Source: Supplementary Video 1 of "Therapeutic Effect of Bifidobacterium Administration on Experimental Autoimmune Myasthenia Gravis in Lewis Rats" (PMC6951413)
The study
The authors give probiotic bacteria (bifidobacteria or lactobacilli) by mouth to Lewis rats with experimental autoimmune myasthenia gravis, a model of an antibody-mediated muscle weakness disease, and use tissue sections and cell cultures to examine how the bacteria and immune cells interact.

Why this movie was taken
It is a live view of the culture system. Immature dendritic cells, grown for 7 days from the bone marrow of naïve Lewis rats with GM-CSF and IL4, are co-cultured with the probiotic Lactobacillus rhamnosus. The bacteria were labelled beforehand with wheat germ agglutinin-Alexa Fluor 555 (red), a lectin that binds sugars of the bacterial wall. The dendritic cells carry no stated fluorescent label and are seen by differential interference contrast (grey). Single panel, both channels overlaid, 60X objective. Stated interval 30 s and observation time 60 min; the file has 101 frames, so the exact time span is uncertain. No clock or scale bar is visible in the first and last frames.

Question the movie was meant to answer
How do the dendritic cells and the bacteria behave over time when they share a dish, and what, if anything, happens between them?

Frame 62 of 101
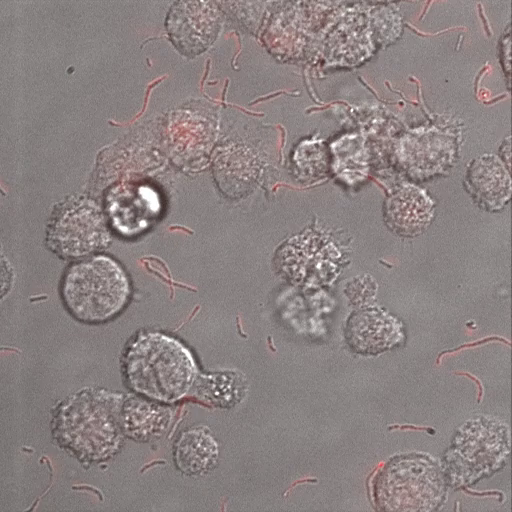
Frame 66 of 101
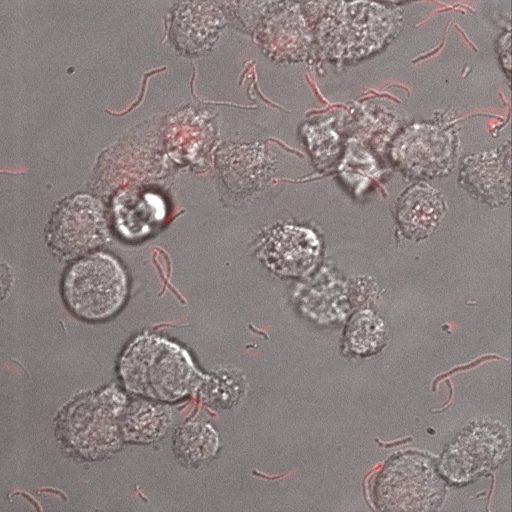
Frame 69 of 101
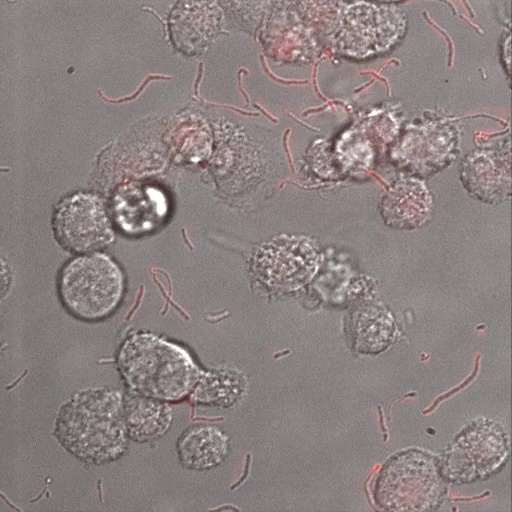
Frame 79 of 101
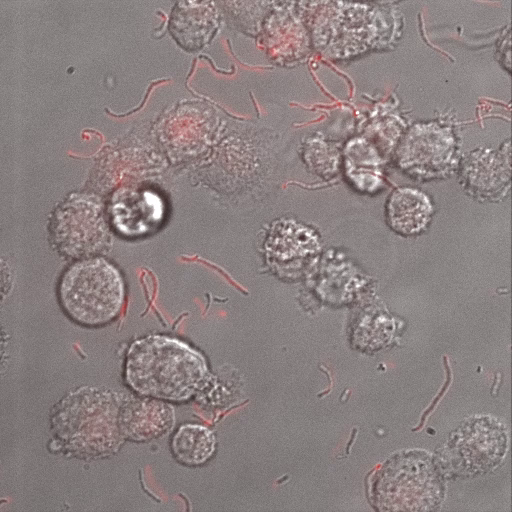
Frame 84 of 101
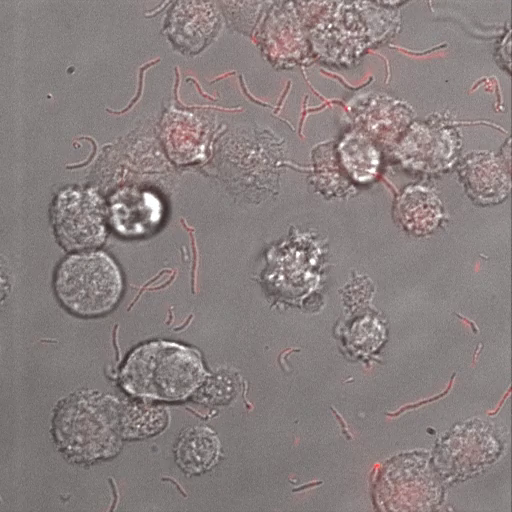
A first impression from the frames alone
A second curved boundary appears inside a large dendritic cell as its neighbour narrows to a granular tail: partial cell-in-cell entry or overlap?. Seen: two rounded cells sit side by side at the start. The smaller one narrows into a neck with a granular tail. The larger one widens, and from roughly frames 61-72 a clear arc appears inside its outline on the neighbour's side. The arc is obvious at 79, 81, 86, 92 and 98. The notes do not describe it. Inference: the smaller cell's body may be sliding under or over the larger cell, or be partly enclosed by it (entosis-like entry, emperipolesis or uptake of a dying cell). A nucleus coming into focus, or a large vacuole, is a simpler alternative. If cells eat or invade each other here, label in a cell could come from a bacteria-loaded neighbour.

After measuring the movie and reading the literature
One immune cell outgrows its shrinking neighbour
In one touching pair of immune cells, one cell's outline grew by about 62% while its neighbour's visible part shrank by a similar area and a curved line appeared inside the larger outline, but this single-plane, unstained movie cannot show whether one cell entered, overlapped or only pressed against the other.

The tests that would settle this, a z-stack with membrane, nuclear and death dyes, cannot be run on this file. The evidence is one pair of cells.

Two dendritic cells touch from the start, a smooth round one and a granular one. The first reader saw the granular cell narrow to a tail while a second curved edge appeared inside the larger one. Both changes are real. The larger outline grows from 2446 to 3951 square pixels and the neighbour's visible part falls from 3329 to 1780, while one control cell grows 9%. The curved line exceeds the control's maximum in 32 of 44 frames from frame 58, 14 of 32 in frames 26-57 and 1 of 20 at the start, so it builds up gradually. The area change is half complete by frames 28-34, earlier than the reader's dates.

What the line encloses is not shown. The neighbour first becomes polarised, with granules far from the contact. Later the granular end stays outside, and at frames 80-81 granules lie within the larger outline. My preferred reading, at about even odds, is packing: the neighbour's body pressed against, overlapping or folded into the larger cell. Sliding beneath an unchanged cell would not keep the combined area nearly constant.

Several measurements count against any simple transfer. At frame 25 the large cell had made 46% of its gain but the neighbour only 23% of its loss. Most growth was over before the line became strong. The inner region is finer-textured than the neighbour was. A faint inner circle exists at frames 12-15. These suit independent spreading, with a nucleus or vacuole coming into view. Against a nucleus, the inferred scale gives about 20 by 23 micrometres, far above the one stained nucleus in Fig. 4D. Partial engulfment is not excluded, since the shared outline is round and smooth at frames 30-57, but no vacuole is seen and the tail never enters.

None of three other movies showed the same sequence in the frames inspected. One cluster in Video 2, without bacteria, packs into an oval with internal arcs and separates again, so such pictures can arise from reversible packing. Whether bacteria matter is untested.

The passages read in the source paper do not mention it; Fig. 4A is the same field before the line is clear, and Fig. 5 was not opened. A review I opened credits homotypic cell-in-cell structures in white blood cells to 1925. What would be new is only a possible case in dendritic cells. The observation stands; the entry interpretation cannot be decided.

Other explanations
1. The large cell's own nucleus or vacuole, seen as it spreads while the neighbour contracts separately, about 25%. For: fine texture; faint inner circle at frames 12-15, before most of the exchange; growth leads loss. Against: with 0.43-0.44 um/px, inferred from the 20X figure and the Fig. 4A bar, the body is about 20 x 23 um, larger than the one DAPI nucleus in Fig. 4D, roughly 6 x 12 um; no such ring in the control.
2. Partial engulfment or cell-in-cell entry, about 17%. For: round single outline growing as the neighbour shrinks; inner body of the right order of size. Against: no cup or vacuole gap seen, tail outside at the end, texture mismatch, growth leads loss.
3. Fusion, about 5%. For: summed area nearly constant. Against: boundary and texture difference persist.
4. Focus or general swelling, about 3%. Against: control +9%, no comparable arc rise.

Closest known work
PMC8534218 (opened, keyword passages) is the nearest: a review of cell-in-cell structures. Same: homotypic forms, including white blood cells (it credits Lewis, 1925); phagocytes taking up viable cells; cannibalism typically over 30 min; entosis with the inner cell in a vacuole. Differs: enclosure is not shown here; the cells are rat dendritic cells with lactobacilli. Left as new: only a possible instance in this cell type.
Not opened, abstract openings only: PMC8325834 (leukocytes engulfed by non-tumour and cancer lines); PMC2639598 (rat GM-CSF/IL-4 dendritic cells); PMC7956485 (trogocytosis). Searches 27, 30, 34-36 returned no direct dendritic-in-dendritic report; they cover only open titles and abstracts.

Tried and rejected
Control trace with wrong centre (control areas discarded; its large-cell areas, 2459 to 4011 px2, agree with). Broken tracing code (all discarded). Repaired run: a check, overlays looked at. Texture as proof of identity: rejected, inner region is finer than the neighbour was. Detector radius as body size: rejected. Red transfer: no clear difference. Other contact pairs: curved contact lines, no comparable takeover, viewed only.

